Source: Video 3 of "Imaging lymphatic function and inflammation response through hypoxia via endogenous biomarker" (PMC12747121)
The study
The authors image living mice given 5-ALA, which boosts the body's own protoporphyrin IX (PpIX). PpIX delayed fluorescence (DF) is quenched by oxygen, so it reports low oxygen where PpIX is present; prompt fluorescence (PF) reports PpIX amount. They test whether this can be used to study lymphatic function in wound, inflammation and tumour models.

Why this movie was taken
It is the severe-injury case. An anaesthetised athymic nude mouse has a sutured skin wound (1 cm in this model) above the right hind-leg flank, with visible swelling. Left panel: DF (hypoxia) in a colour map over a greyscale white-light image; no colour scale is shown. Right panel: PF in red/pink. Labels mark the wound, the inflamed area and a vial of deoxygenated PpIX; the other vial is the normal (oxygenated) PpIX control. The printed clock reads 1 min at the start and 2 min at the end. The system's field of view is about 6 × 6 cm, acquired at 20 frames per second; many movie frames are repeats.

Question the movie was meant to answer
Where are the DF and PF signals in an injured mouse, does either change over time, and do the two channels behave alike?

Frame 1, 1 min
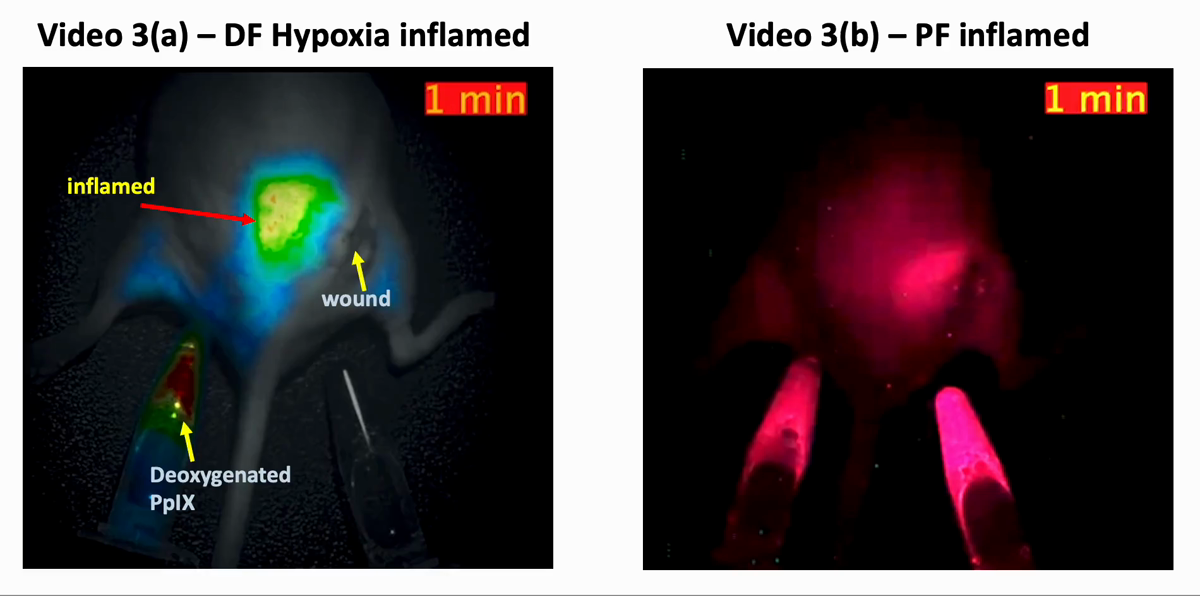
In this anaesthetised mouse, the tissue beside a sutured wound is being tested for low oxygen. Skin cells take up 5-ALA and convert it through the haem pathway, ending in mitochondria, to PpIX. Light drives some PpIX into a long-lived triplet state; oxygen normally quenches it, so DF emerges where PpIX is present and oxygen is scarce. Blood vessels supply that oxygen, while lymphatics clear the fluid, protein and immune cells that leak out after injury. The movie asks whether the hypoxic signal stays put, shifts or drains.

The inflamed tissue already appears hypoxic: DF peaks on the midline side of the wound, with a weaker extension toward the tail base, a faint bridge from there toward the opposite thigh, and faint signal at both thighs. The wound itself gives little DF. PF is spread across the rump but peaks between the DF core and the wound, so PpIX amount alone does not explain the DF pattern. The vials support this reading, since both emit strong PF but only the deoxygenated one gives strong DF.

Swelling probably lengthens oxygen's diffusion path and compresses small vessels, while recruited leukocytes may consume more oxygen. The thigh signals lie near the knee pit and the extension runs toward the tail base, where the popliteal and sciatic nodes sit along one drainage route of the mouse hind limb (PMC5935665). The authors' caption reports draining nodes in this view, so node tissue may contribute, but poorly perfused skin would look similar and one frame shows no flow.

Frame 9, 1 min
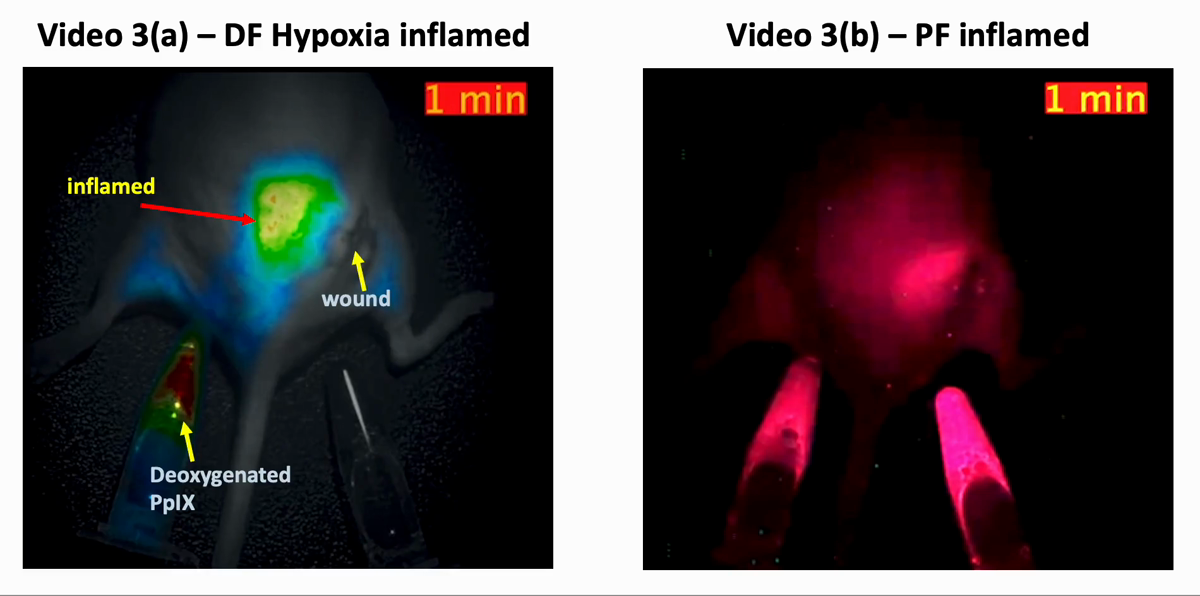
The inflamed tissue stays hypoxic in the same place: the DF peak on the midline side of the wound, its weaker tailward extension and the faint thigh signals keep their outlines, and the wound itself remains nearly free of DF. PF also still peaks closer to the wound than DF, with no shift beyond the slight flicker between frames, so the mismatch between PpIX amount and low oxygen persists.

The clock has not advanced and many frames are repeats, so this stillness may cover very little real time. It cannot separate a stable oxygen deficit from slow change, and it neither supports nor excludes lymphatic drainage along the tailward extension. Lymph propelled by contracting collecting vessels can move in pulses over seconds in other mouse studies, but no such packet is visible here.

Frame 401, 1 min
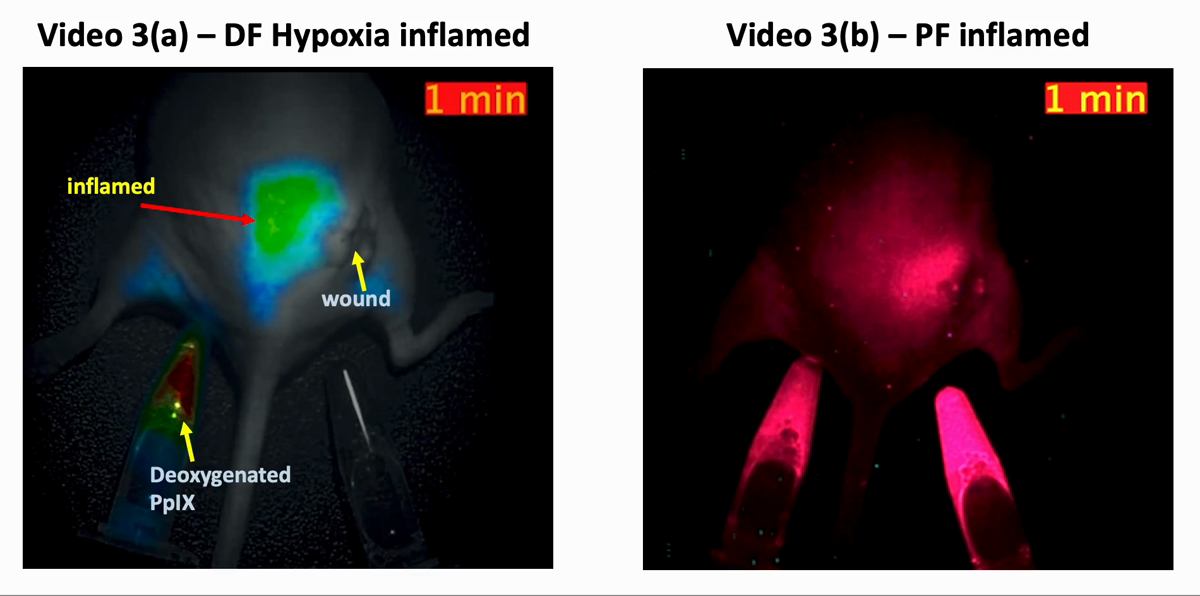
The inflamed tissue is losing DF where it stands, probably because oxygen is returning to it. The DF core beside the wound stays broad at first while the wound-side thigh briefly brightens; the hottest part of the core then halves and almost vanishes over two new images. The extension pulls back from the tail base, the bridge toward the opposite thigh fades, and by the end both thighs are weaker. PF keeps its peak near the wound with no comparable fall, and the deoxygenated vial stays strong, so neither PpIX loss nor dimmer excitation readily explains the change. Modest photobleaching could contribute, but it should lower PF too.

Reopening or dilating small vessels could improve local oxygen delivery. The weakening at both thighs instead hints at a body-wide influence, such as breathing or circulation shifting under anaesthesia; neither is measured here. Lymphatic drainage of a hypoxic pool should carry signal outward. The early gain at the wound-side thigh could be such a step, but it comes before the core falls, and later the extension retreats and no distant site brightens. The remaining core signal shows the oxygen deficit has eased but not resolved.

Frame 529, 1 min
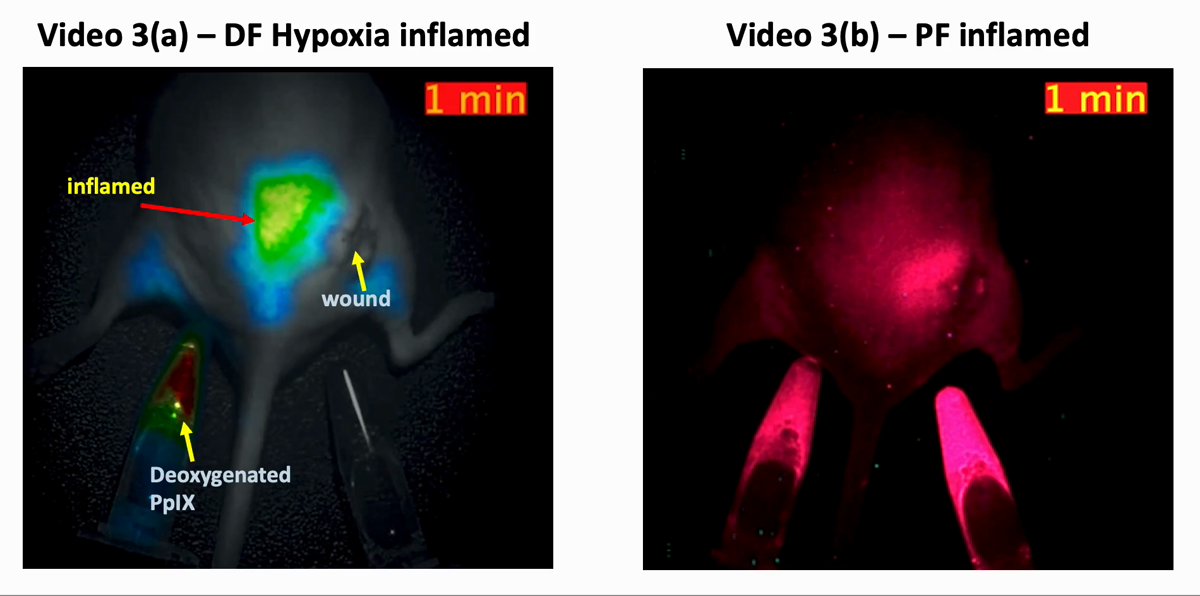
The inflamed tissue is becoming hypoxic again, so the earlier easing was a temporary dip rather than the start of recovery. DF returns in two steps. The core beside the wound rises first, then it rises further as the tailward extension refills and both thighs strengthen. The faint bridge at the tail base does the opposite and fades further. PF keeps its pattern near the wound and the deoxygenated vial stays steady, so oxygen availability, rather than PpIX amount or excitation, is the likelier variable. This reversal also argues against photobleaching as the main cause of the earlier fall.

Oxygen supply and cellular consumption are probably close to balance here, so a small drop in perfusion or breathing could unquench PpIX quickly. The joint response of core and thighs fits a body-wide contribution, but the fading bridge shows that at least one nearby patch reoxygenates at the same time, so local vessel tone must matter too. The core-before-extension order would also fit lymph moving tailward, but no discrete front travels between them, and repeated frames blur the timing.

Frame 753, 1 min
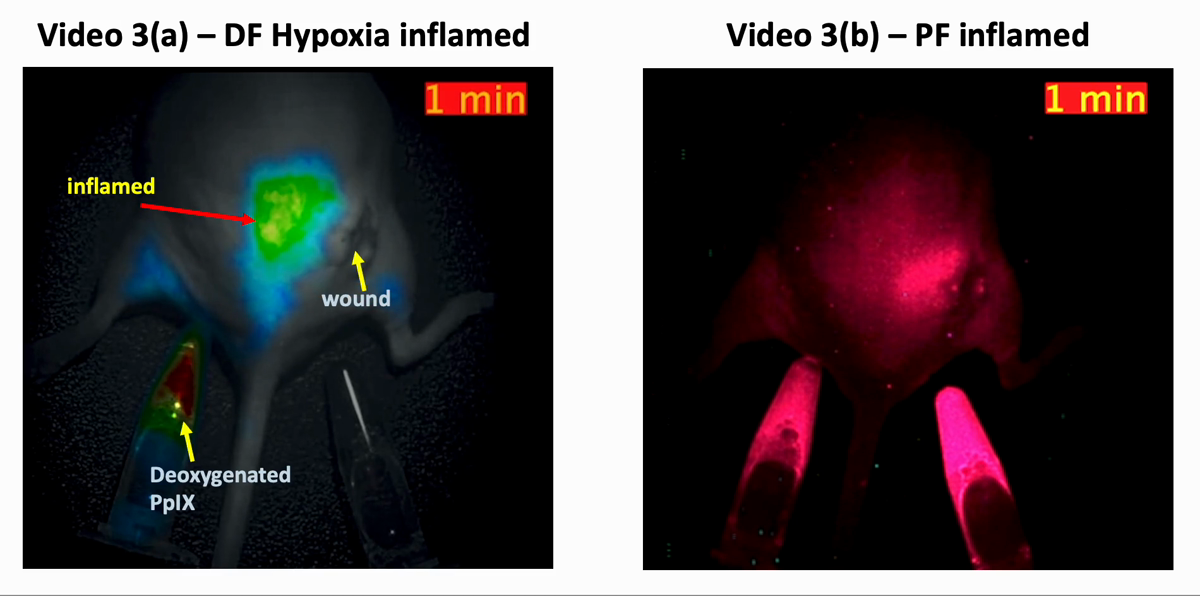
The inflamed tissue first becomes more hypoxic, then parts of it diverge. The DF core beside the wound climbs back almost to its level at the start of the movie, with a small hot spot inside it, while the tailward extension broadens and lengthens. By the end the core has fallen below its level at the start of this interval, yet the extension, now narrower, reaches farther toward the tail base. PF keeps its peak near the wound and the deoxygenated vial stays strong, so PpIX amount or excitation explains this poorly.

A core that fades while the extension advances fits PpIX-bearing, oxygen-poor interstitial fluid or lymph moving tailward better than the earlier joint rise and fall did. Separate swings in skin perfusion could still produce it, and no discrete packet is seen to travel. The wound-side thigh also loses DF, starting while the core is still rising, whereas the opposite thigh largely keeps it. This weakens my earlier case for a body-wide cause and points to more regional control of oxygen.

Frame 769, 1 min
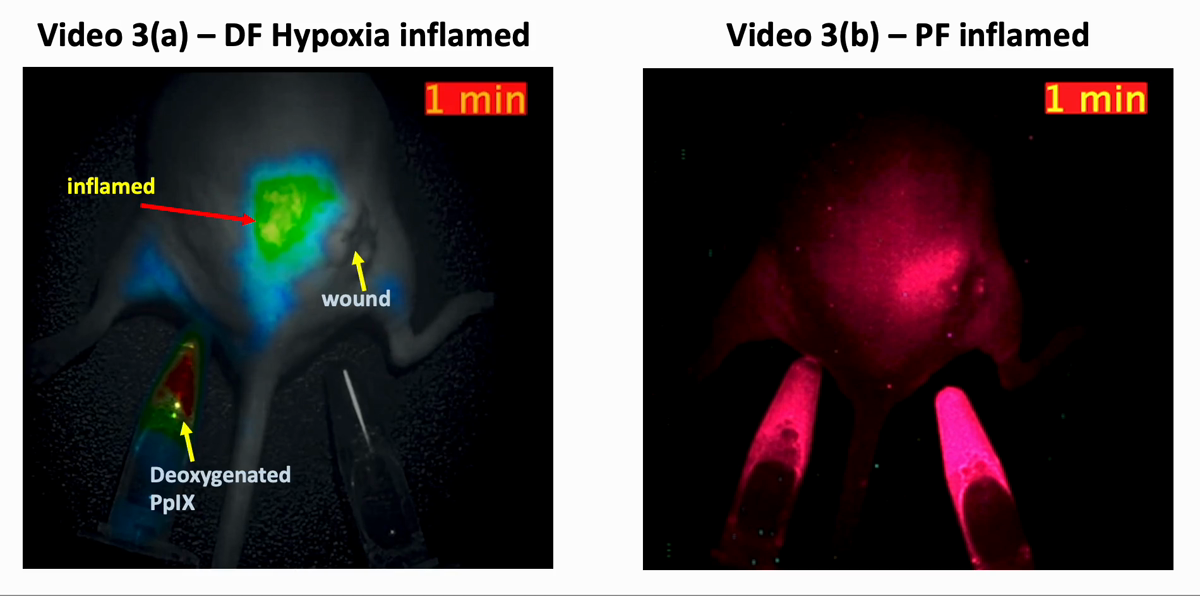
The inflamed tissue holds its oxygen deficit unchanged over this interval. DF in the core beside the wound keeps the same shape and the same small hot spot, the tailward extension stops at the same place near the tail base, and both thighs keep their faint signals. PF still peaks nearer the wound, so the mismatch between PpIX amount and low oxygen persists.

This pause neither strengthens nor rules out the idea of oxygen-poor fluid moving tailward: the extension does not advance and the core does not fade further. Lymph flow can pause between contractions of collecting vessels, as known from other mouse work, but a brief balance between oxygen supply and consumption would look the same. The clock has not advanced and movie frames are repeated, so the stillness may cover too little real time to call a plateau.

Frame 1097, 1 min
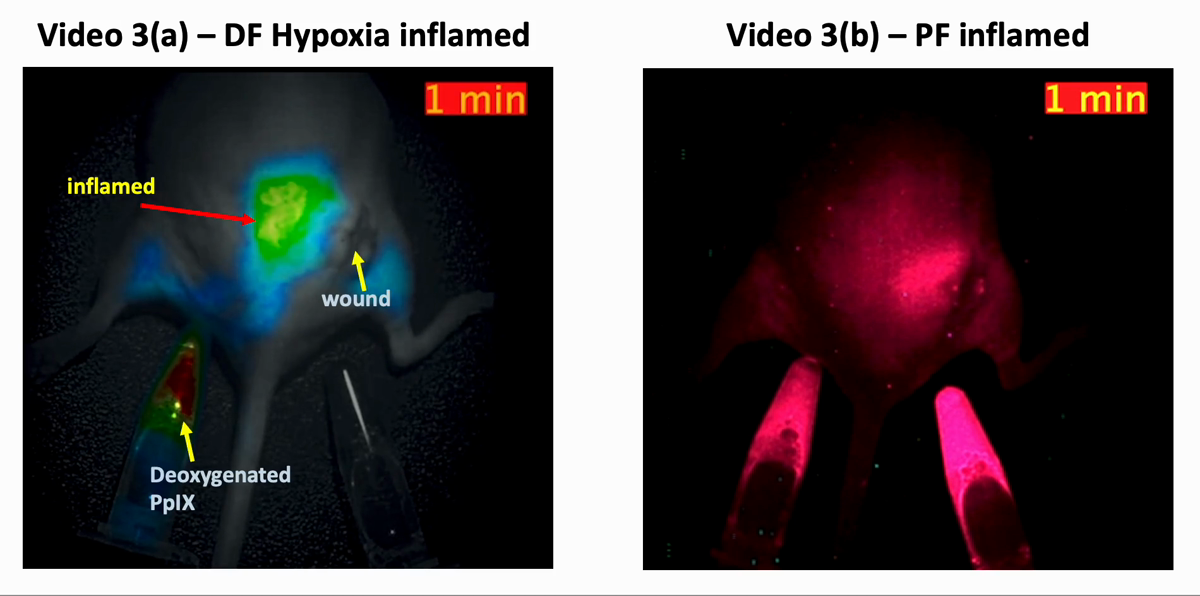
The inflamed tissue goes through another oxygen swing, and the low-oxygen zone ends up wider. DF in the core beside the wound falls until its hot spot nearly disappears, and it stays low for a while. Before the core recovers, signal begins to spread sideways at the tail base and the wound-side thigh starts to strengthen. The core then regains an extensive hot region, while weak DF bridges toward the opposite thigh and the wound-side thigh ends well above its starting level. The wound stays nearly free of DF. PF keeps its peak beside it and the deoxygenated vial stays strong, so changing oxygen remains the better explanation.

A falling core followed by peripheral gain could reflect lymph or interstitial fluid leaving and the core refilling, but no moving front connects them. The core and periphery then rising together fits a regional perfusion drop, probably from fluctuating vessel tone, at least as well. This periphery-first order weakens my earlier core-to-tail argument for lymph flow.

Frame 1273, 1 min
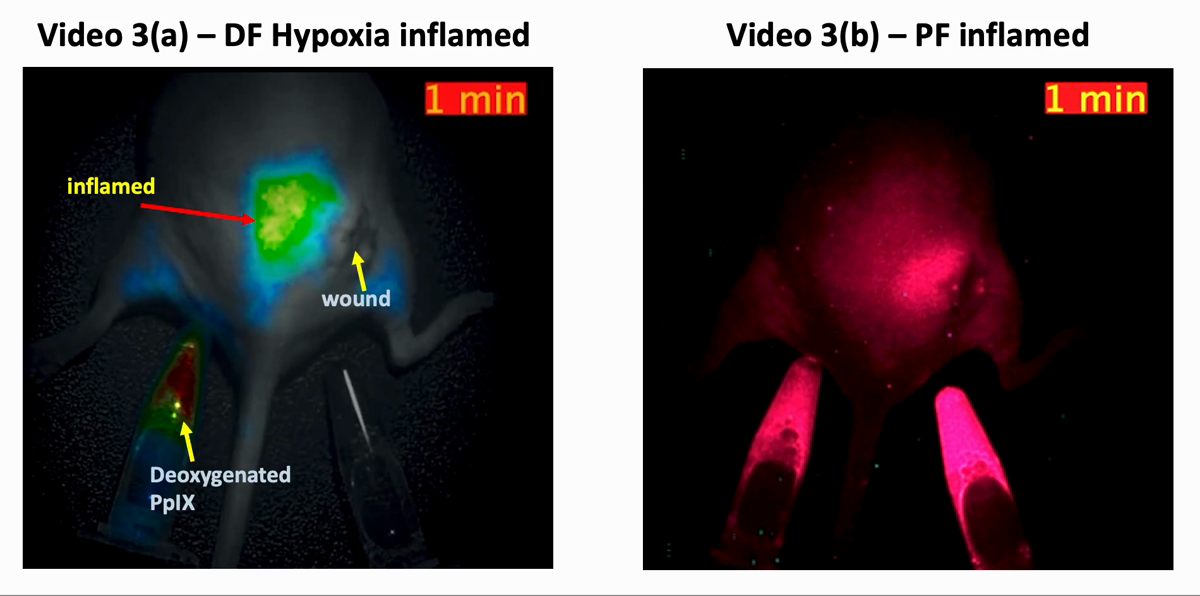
The inflamed core reaches another oxygen low while its surroundings fluctuate separately, and the interval ends with a narrower low-oxygen zone. Core DF beside the wound rises while the weak bridge at the tail base thins. The bridge then partly returns as the wound-side thigh dims, with the core still at its peak. At the end the core falls back to about its starting level and the bridge and extension shrink again, yet the wound-side thigh regains part of its signal. The opposite thigh changes little. PF keeps its peak near the wound and the deoxygenated vial stays strong, again pointing to oxygen rather than PpIX amount.

Neighbouring skin areas are therefore not reoxygenating in one fixed order. Blood diverted between adjacent vascular beds could make core, bridge and thigh move in different directions, while swollen tissue, with compressed vessels and high cellular demand, probably stays oxygen-poor longest. The thigh's late gain as the core falls would also suit hypoxic fluid leaving the core, but the gain is small, the extension retreats, and no front connects them. Lymph that reoxygenates on the way would lose its DF, so drainage is not excluded.

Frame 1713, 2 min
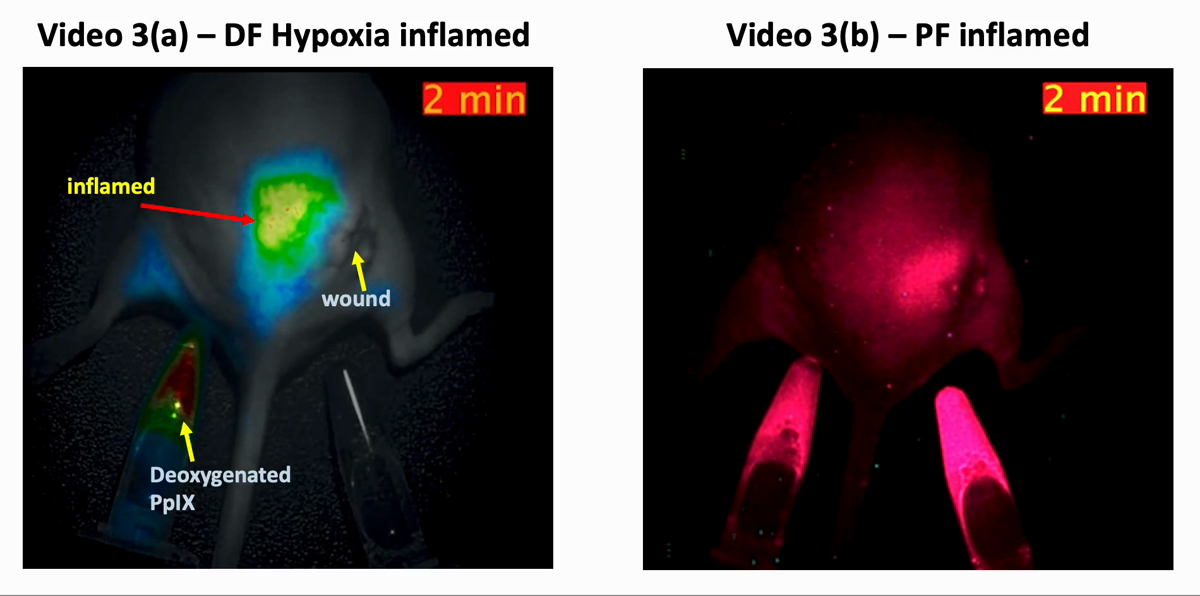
The inflamed tissue eases and then becomes more hypoxic than at the start of this interval, completing another reversible oxygen swing. Core DF falls until its hot spot almost vanishes while the tailward extension and bridge thin; core and extension then rebuild together, ending with a larger, stronger core and a broader extension. The wound-side thigh dims, briefly recovers, then fades while the core keeps rising; the opposite thigh persists. PF stays brightest beside the wound with only slight flicker, and the deoxygenated vial remains strong, so the channels behave differently and oxygen is the main variable.

The swings in the core have now proved regular: three full cycles have passed at nearly even spacing, each spanning about seven or eight new DF images. The clock has advanced only to 2 min, so each cycle lasts at most about 20 s. Vasomotion driven by vessel muscle or nerves has periods of about 7-50 s in skin blood-flow recordings, mostly from people (PMC12894106), and leg lymphatics of lean mice contract about nine times a minute (PMC3979858), so both remain candidates. Breathing is faster, but it could appear as a slow swing if the images undersample it. Core and extension refill together with no travelling front, which gives little direct support for lymph transport.

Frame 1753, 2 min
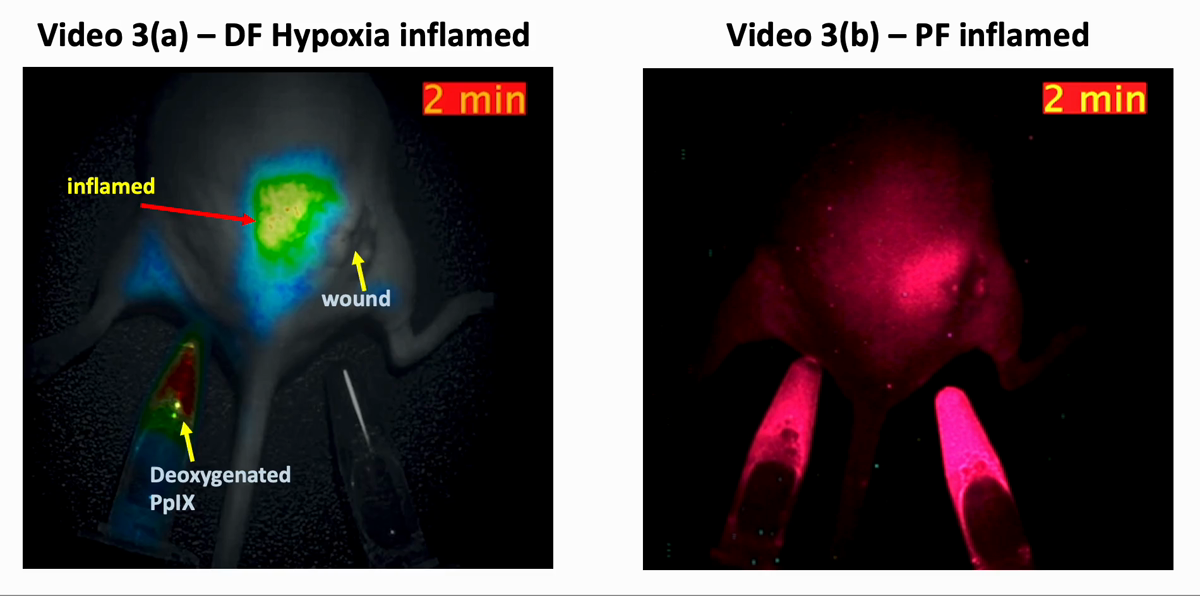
The inflamed tissue stays at the high level of hypoxia it had just reached, with no further swing. DF in the core beside the wound keeps its strong, broad peak, the tailward extension still ends at the tail base, and the opposite thigh keeps its weak signal while the wound-side thigh keeps only a trace. PF remains brightest nearer the wound, and both vials are steady.

Because many frames are repeats, this may be a held image rather than a true balance between oxygen supply and consumption. Nothing moves along the extension, so this interval adds no evidence for lymph transport. The persistent mismatch does support the main reading: PpIX is widespread, and DF picks out the part of it where oxygen is low. The wound-side thigh still has PF, so its scant DF probably reflects better oxygenation rather than absent PpIX.

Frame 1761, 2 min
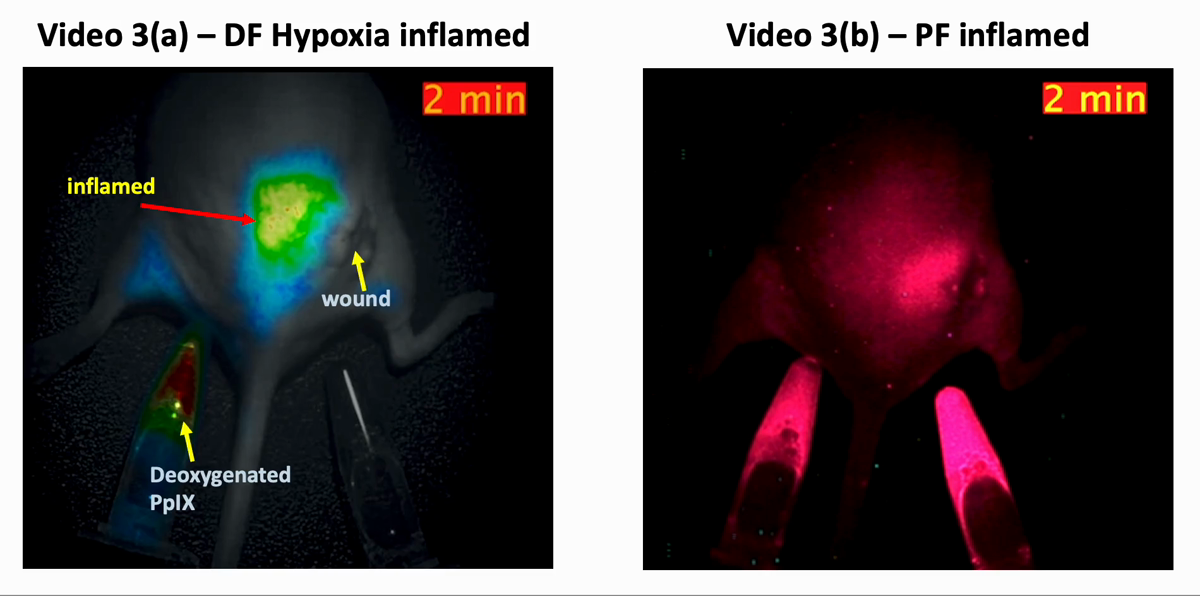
The inflamed tissue shows no further change in oxygenation. DF keeps the same core beside the wound, with the same tiny hot spots, and the same tailward extension, while PF still peaks closer to the wound. The trace of DF at the wound-side thigh is unchanged too, so that tissue is probably better oxygenated than the core rather than fully reoxygenated. Such exact persistence, after the earlier swings, suggests a repeated image, so it does not show that oxygen supply and consumption have reached a balance.

So far, core DF has risen and fallen reversibly and rhythmically while PF kept nearly the same pattern, which points to changing oxygen in tissue that already holds PpIX. Fluctuating perfusion around swollen, oxygen-consuming tissue remains the simplest explanation, though blood flow was not measured. Lymph may contribute to the tailward extension, but no travelling front was seen to demonstrate it.

